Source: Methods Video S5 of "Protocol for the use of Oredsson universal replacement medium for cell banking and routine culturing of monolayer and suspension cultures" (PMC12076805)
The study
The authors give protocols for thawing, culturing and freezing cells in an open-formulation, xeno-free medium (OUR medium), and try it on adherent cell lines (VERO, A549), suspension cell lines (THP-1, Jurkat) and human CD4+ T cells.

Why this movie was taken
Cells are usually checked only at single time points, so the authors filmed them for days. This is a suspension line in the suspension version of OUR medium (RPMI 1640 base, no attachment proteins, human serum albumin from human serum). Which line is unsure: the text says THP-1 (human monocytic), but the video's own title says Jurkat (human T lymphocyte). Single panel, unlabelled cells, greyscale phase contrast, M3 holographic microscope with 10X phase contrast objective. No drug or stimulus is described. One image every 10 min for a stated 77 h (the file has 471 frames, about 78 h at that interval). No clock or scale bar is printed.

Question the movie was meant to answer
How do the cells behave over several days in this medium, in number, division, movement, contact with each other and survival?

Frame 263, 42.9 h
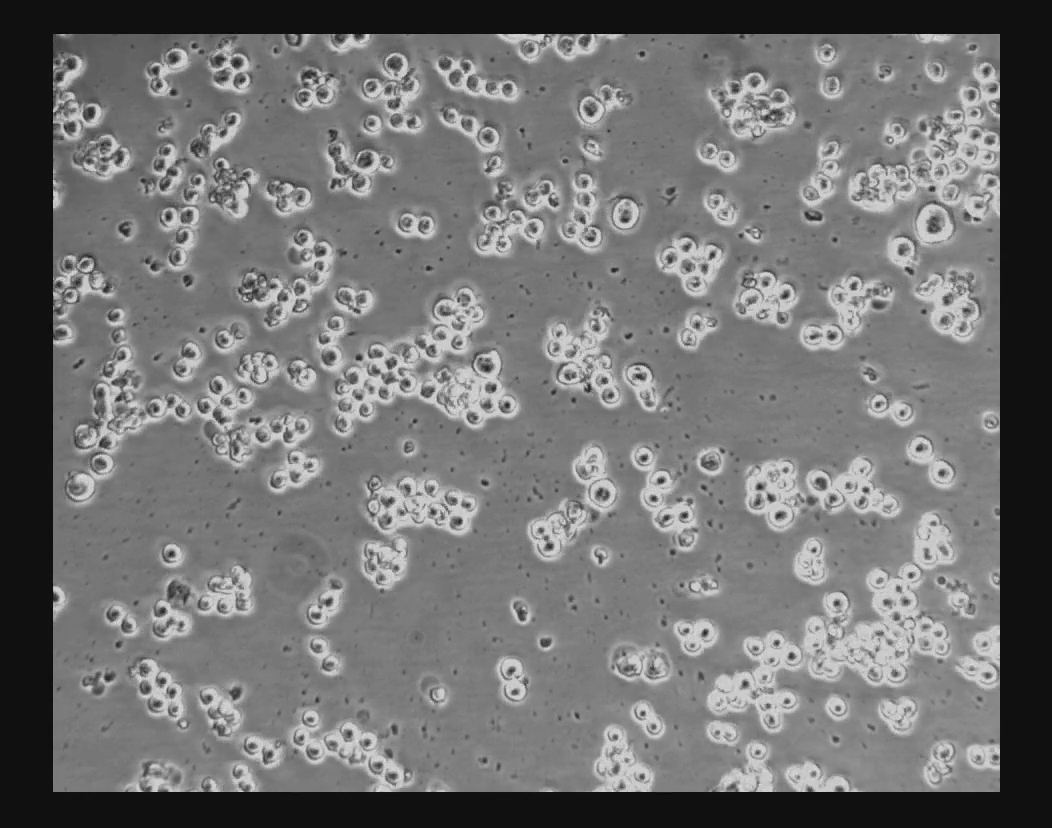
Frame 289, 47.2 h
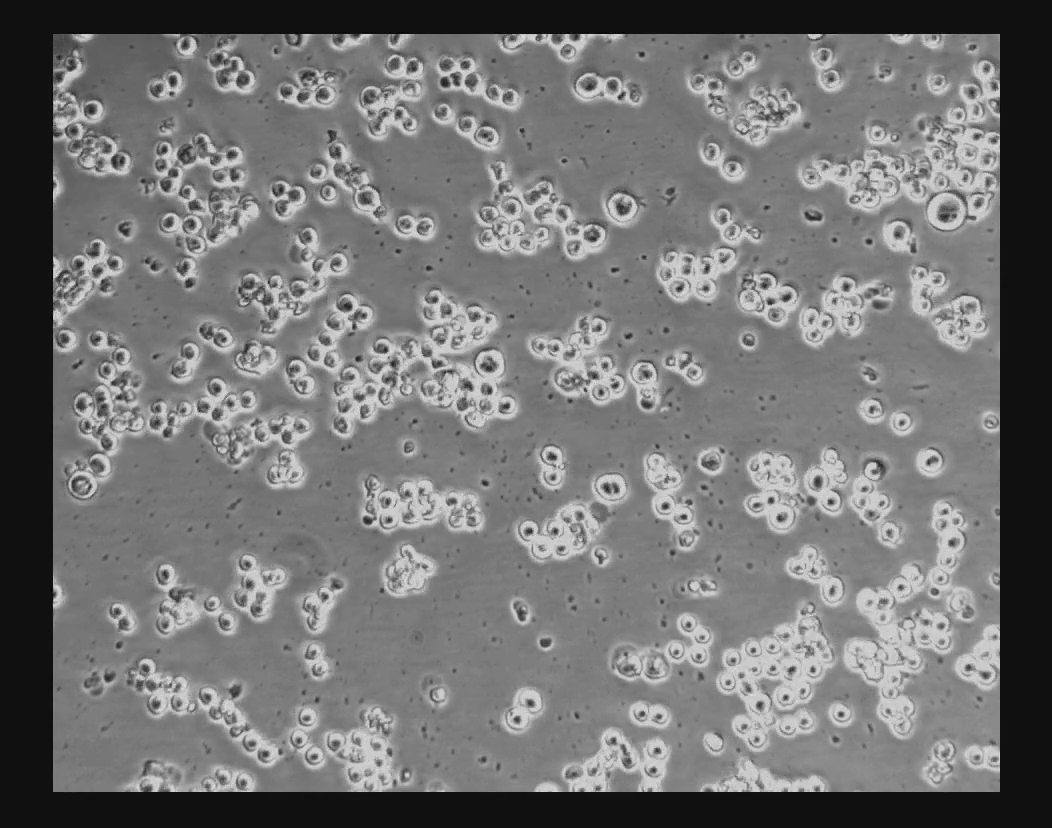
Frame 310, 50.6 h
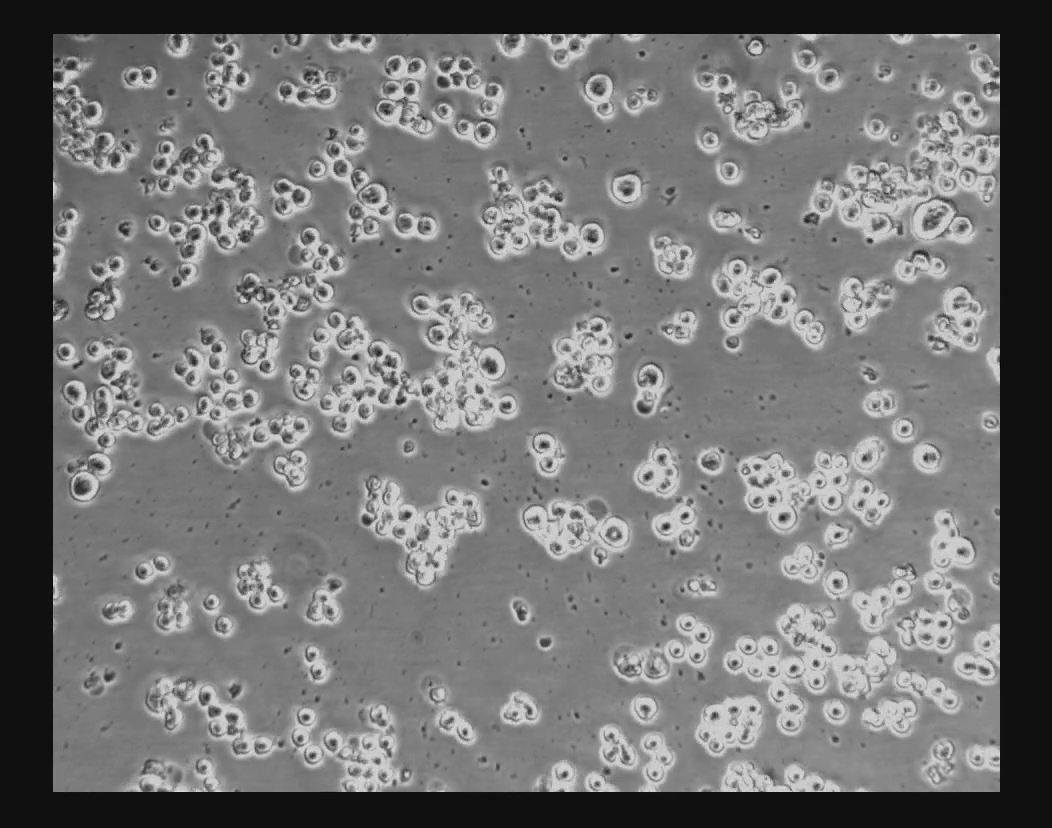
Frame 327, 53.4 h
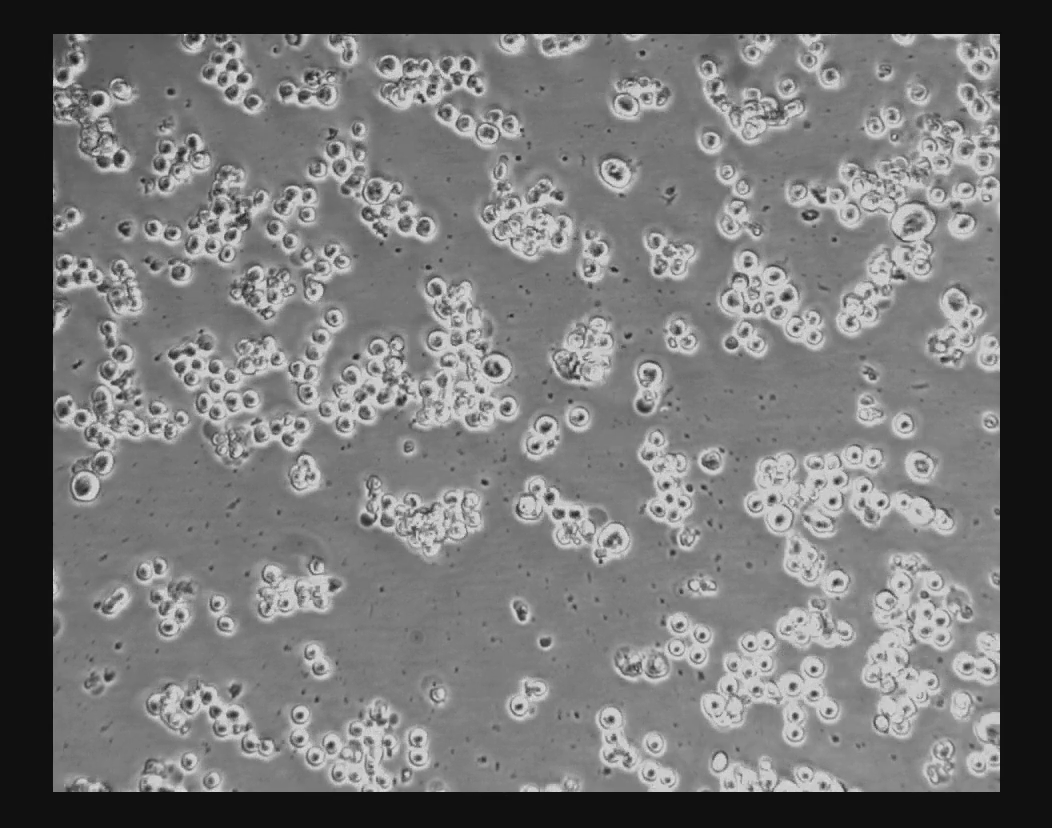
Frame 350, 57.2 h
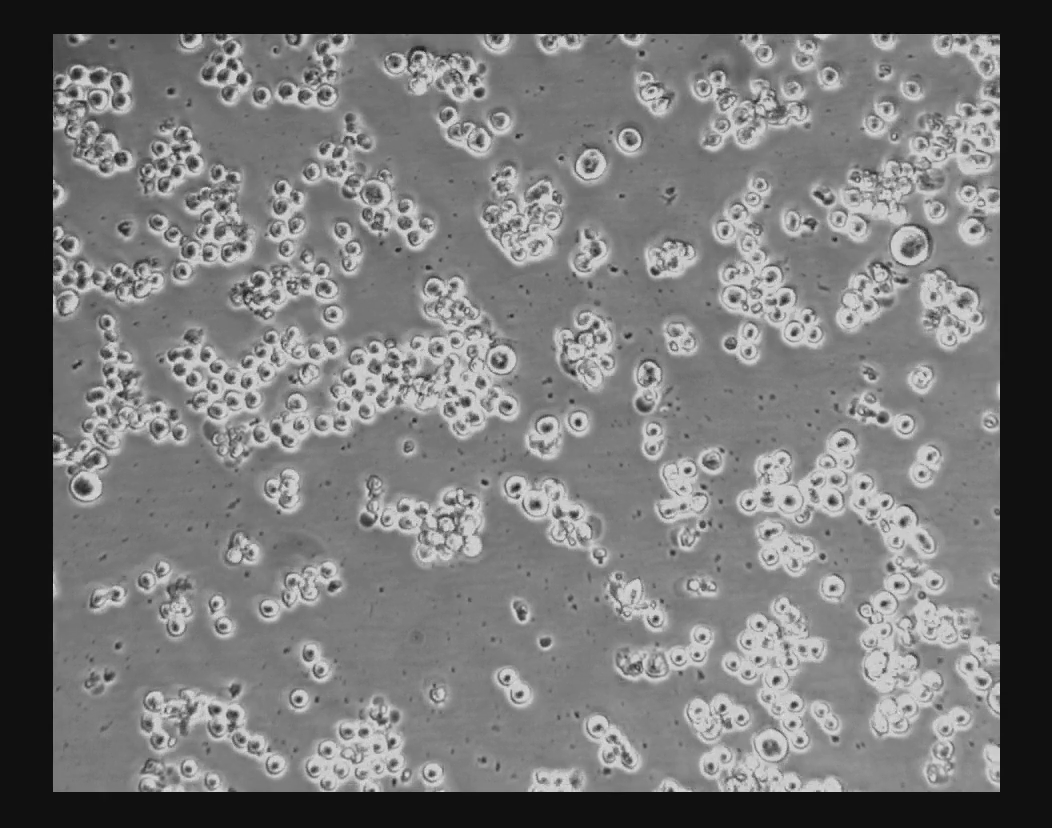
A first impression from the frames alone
A giant cell furrows almost to two bodies, then becomes one cell again. Seen: the cell is already oversized by 18.8 h. It pinches at 48.5-48.8 h and is two bodies with separate dark centres joined by a neck at 49.0-49.3 h. It is one round cell by 50.0 h and stays single to 77 h. Known: a regressed cleavage furrow leaves a binucleate or polyploid cell. Inference: it was probably polyploid before this attempt and failed again, so the movie may show a repeat failure and not the origin of the giant. No drug was added. Two cells touching and overlapping is a weaker alternative, because no second large cell is seen before or after.

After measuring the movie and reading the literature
Giant cell nearly divides, then rejoins as one
In an untreated human blood-cancer cell culture, one giant cell pinched almost into two and merged back within about an hour, and a second giant split into three pieces of which two appeared to rejoin.

A giant cell near the right edge tries to divide and does not manage it. At frames 286-292 it is a smooth sphere about 38 pixels across, against about 20 for the few ordinary cells measured. At 294-299 it ruffles and bulges. At 300-302 it is two bodies, each with a dark centre. At 303 both centres lie in one dumbbell outline, and by 306-308 there is one round cell, single whenever viewed to the end. No drift, refocus or repeated frames explain this.

What is missing comes first. Without DNA, spindle or membrane labels, mitosis, nuclear number and ploidy are inferred, and ten-minute sampling cannot separate a regressing furrow from rejoined daughters. Cause is untested.

Did a second cell come and go? No other large cell arrives or leaves. Rough volumes are 30,000 cubic pixels before, 21,000 as two bodies and 25,000-28,000 after, but frame 300 drawn as one outline gives 57,000, so size only shows no lasting gain. Was it squirming? The same giant makes one-sided lobes in single frames at 335 and 338, so shape change alone is not proof.

Other giants help. Of six followed, three split. The lower-left one goes from a sphere at frame 245 to three bodies by 248; two appear to rejoin by 254 and the third stays a separate cell. The top-centre one makes two bodies that do not visibly rejoin; one later looks dying, and a nearby cluster weakens this track. Three show no clear split. So full reversal is one of three splits. One ordinary cell dividing near frame 161 keeps its daughters apart. Failed cytokinesis remains the best reading, about 80%.

The first reader's repeat-failure idea is open. The cell was large beforehand, from about frame 77. A multi-body episode at frames 43-50, followed by a large round cell with fragments, may be an earlier failure about 42 h before, but the image edge cuts it off: about even odds.

The source paper describes none of this; its relevant figure shows counts and its supplement costs. The nearest work, PMC4891019, filmed daughters fusing back and three cells becoming two under asbestos fibres. PMC6721694 gives 0.3-0.4% spontaneous failure in controls, and PMC9957731 repeated endomitosis in giants. Only the setting is left as new: one untreated leukaemia suspension culture, line uncertain. The other suspension movie was too coarsely sampled to be a test.

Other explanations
1) Motile or blebbing contortion of an interphase giant, no mitosis: about 14%. FOR: large one-sided lobes at frames 335 and 338, shape changes at 76-80, no DNA marker. AGAINST: those lobes are single frames without two comparable dark-centred bodies; in G2 the same sequence left a separate daughter.
2) A second cell overlapping and leaving, or two cells fusing: about 4%. FOR: clusters touch the giant at 294-299 and the volume figures are noisy. AGAINST: both bodies (25-30 px) exceed the few ordinary cells measured; no large cell arrives or leaves; no lasting gain in size.
3) Completed division followed by daughter fusion: cannot be told from bridge regression at 10-min sampling; counted inside the best explanation.
4) Focus, drift, compression or splice artefact: about 1%.
5) Cell-in-cell or engulfment: about 1%; no vacuole or internalised cell is seen.

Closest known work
NEAREST: PMC4891019 (opened, passages). Time-lapse of chrysotile-treated RPE-1 and LC-HK2 cells: daughters approach and fuse to one binucleate cell; multinucleated cells enter multipolar mitosis, dividing to 2-4 cells often followed by fusion, including three cells fusing to two. Same: both outcomes seen here (2 to 1, 3 to 2). Differs: adherent cells, fibre treatment, markers. Left as new: only the setting, an untreated leukaemia suspension line.
PMC6721694 (opened, passages): heat-stressed MGC-803 and MCF-7; spontaneous cytokinesis failure in controls about 0.3-0.4%; polyploid cells from cytokinesis failure divide multipolarly more often than bipolarly. Same: failure without treatment. Differs: adherent lines.
PMC9957731 (opened, passages): giant ovarian-carcinoma cells with repeated multipolar endomitosis at about 25-67 h intervals; two daughter nuclei fail to form cells and fuse. Same: repeated failed rounds in one giant. Differs: labelled cells, organoids.
PMC9046281 (search opening only): SF3B1-mutant K562 leukaemia cells form more multinucleated giants.
PMC4751386 (search opening only): incomplete cytokinesis in RANKL-driven osteoclast precursors.

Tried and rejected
Automatic ring fitting of diameter: failed in many frames, not relied on. Repeat, drift and brightness checks: nothing found. A further failed division of G1 at 332-338: only single-frame one-sided lobes, not counted. Three other giants gave no clear split: centre (x about 490, y about 360) at 2-4 frame spacing, frames 206-438; x about 600, y about 540, frames 296-335, changing dark centres only; x about 800, y about 505, every 4 frames from 330, in a cluster. Failure rate not estimated: giants were picked by eye and ordinary divisions were not counted.

